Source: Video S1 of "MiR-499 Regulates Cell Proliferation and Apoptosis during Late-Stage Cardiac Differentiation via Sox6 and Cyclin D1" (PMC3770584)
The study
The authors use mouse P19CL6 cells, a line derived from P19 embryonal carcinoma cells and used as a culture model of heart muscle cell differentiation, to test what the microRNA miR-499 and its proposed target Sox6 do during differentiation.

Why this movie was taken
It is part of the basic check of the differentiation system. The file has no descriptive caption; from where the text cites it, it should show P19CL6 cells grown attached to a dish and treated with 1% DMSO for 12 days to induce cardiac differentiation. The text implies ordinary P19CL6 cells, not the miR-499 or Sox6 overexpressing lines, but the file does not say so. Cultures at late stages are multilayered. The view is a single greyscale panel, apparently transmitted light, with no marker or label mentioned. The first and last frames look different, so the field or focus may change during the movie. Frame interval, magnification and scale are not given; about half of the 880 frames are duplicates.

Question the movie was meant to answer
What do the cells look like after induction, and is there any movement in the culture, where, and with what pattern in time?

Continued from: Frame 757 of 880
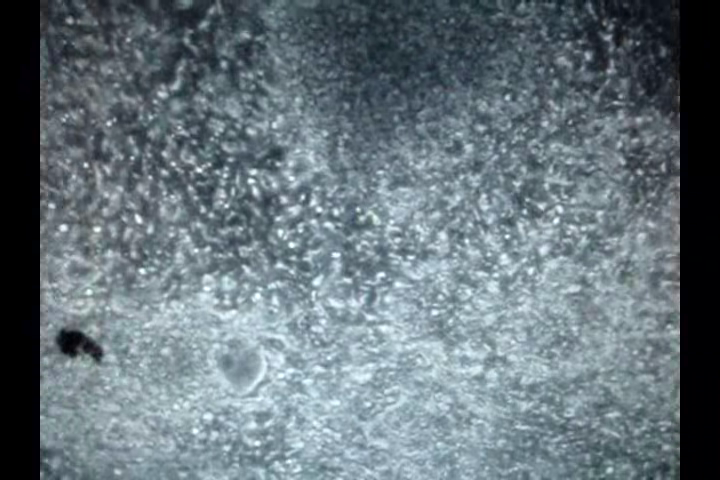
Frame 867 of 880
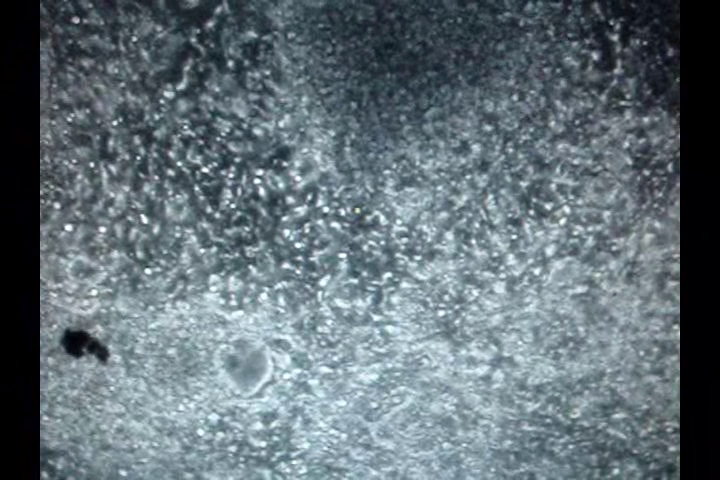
The P19CL6 multilayer comes to rest as the slide ends, regains focus, and beats four times, near frames 773, 797, 821 and 845. The spacing is a steady 24 frames. At each beat the refractile cells are drawn toward the middle of the sheet, cells from the dark region and the flatter layer close in from other sides, and most of the movement reverses within about 4 frames. The smooth round body and the opaque body hardly move, so the field is still and the pull comes from the tissue.

Such even timing is best explained by a pacemaker within the culture whose excitation reaches the coupled muscle on every cycle, with no dropped beat here. Relaxation after the beats near 797, 821 and 845 takes two picture updates, perhaps because the refresh caught the cells while they were still lengthening. Some refractile cells, toward the opaque body, stay still while others of similar appearance move, so refractility does not identify muscle. Between beats all cells return to their former outlines and neighbours, with no lasting contracture.

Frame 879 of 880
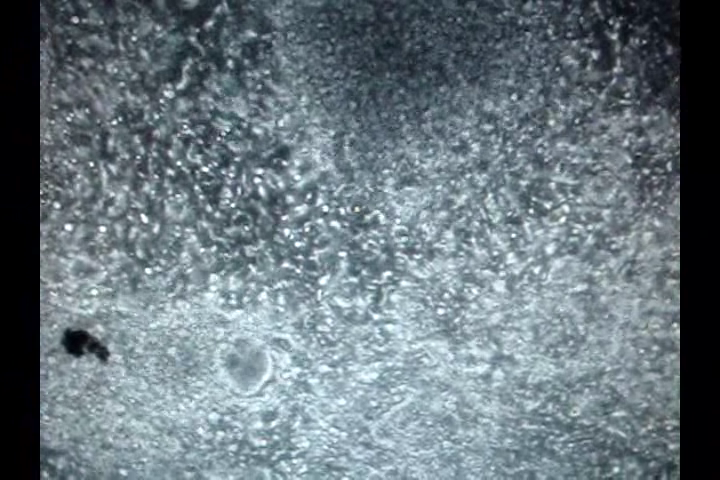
The P19CL6 multilayer probably beats one last time, weakly, between about frames 871 and 877, and is back near rest at frame 879. The refractile cells and flatter layer shift slightly in part of the usual inward pattern, hold it for a few frames and recover, while the smooth round body and the opaque body keep their places. The movement is only a fraction of that in a strong beat, so it would not be convincing alone, but it starts 26 frames after the last contraction, where the rhythm places one.

The cardiomyocytes may have shortened less this time, or the picture may have refreshed away from the peak; these cannot be separated. The softening of fine texture between the refractile cells and the round body fits a small contraction, with compression adding to it.

Across the movie the sheet has contracted and recoiled about every 25 frames, in one repeated pattern that followed the culture through each slide. Spontaneous, regular and mechanically shared beating is what cardiomyocytes formed after DMSO induction would produce, although no marker identifies the cells.

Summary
P19CL6 cells treated with DMSO can, in other work, become heart muscle cells that start beating spontaneously about days 9 to 11 (PMC2398777). Here a crowded, adherent multilayer, with refractile, loosely packed cells beside flatter, partly aligned ones, beats throughout the movie.

About 35 contractions occur between frames 17 and 871, on average 25 frames apart. At each, cells from the dark region, the refractile area and the flatter layer move toward the middle of the sheet, then mostly recoil within about 4 frames. In well-recorded beats about one to two thirds of the visible sheet moves clearly. The bright curved edge beside the ring-shaped cell (for example near 169) and the vanishing outline of the curved strand (567, 717, 745) are the contracted state. The same pattern follows the culture through the slides near 430–450, 499–511, 675–703 and 741–760, which are dish or camera movement. Softening near 30, 585, 631, 683 and 760 is change of focus, between beats.

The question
The movie answers this well. The induced cells form a dense, uneven, cohesive multilayer with few distinct borders. They move spontaneously and rhythmically, as one inward pull and recoil shared across much of the sheet. The smooth round body, the opaque body, the aligned strands and the refractile cells farthest from the beating area hardly take part. Measured intervals run from 20 to 28 frames, and the picture refreshes only about every 4, so most of the variation is within the timing error. No expected beat is clearly missing, though those near 299, 645 and 871 are weak. The frame interval is not given, so a rate per minute cannot be stated; if the file plays in real time at 30 frames per second, which is unverified, it would be about 72 per minute. Without a marker, the cells' identity as cardiomyocytes is inferred from their beating.

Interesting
First, distant parts of the sheet contract within one or two picture updates. This could mean a pacemaker driving electrically coupled muscle, or a smaller muscle area hauling passive neighbours. I am confident of the shared beat, but not of how it spreads. Faster calcium imaging, with and without a gap-junction blocker or blebbistatin, would show the starting point and separate pulling from pulled cells.

Second, recorded beat strength varies. This could be real variation in calcium release, or a short contraction falling between picture updates. I favour sampling, with moderate confidence. Uncompressed video at a higher frame rate would decide.

Third, appearance does not predict movement: some refractile cells beat and others of similar look stay still. This could mark a border of cardiac differentiation, or only of mechanical attachment. My confidence in the cause is low. Staining the same field for cardiac troponin T, alpha-actinin, connexin 43 and Sox6 after recording the motion would test it.

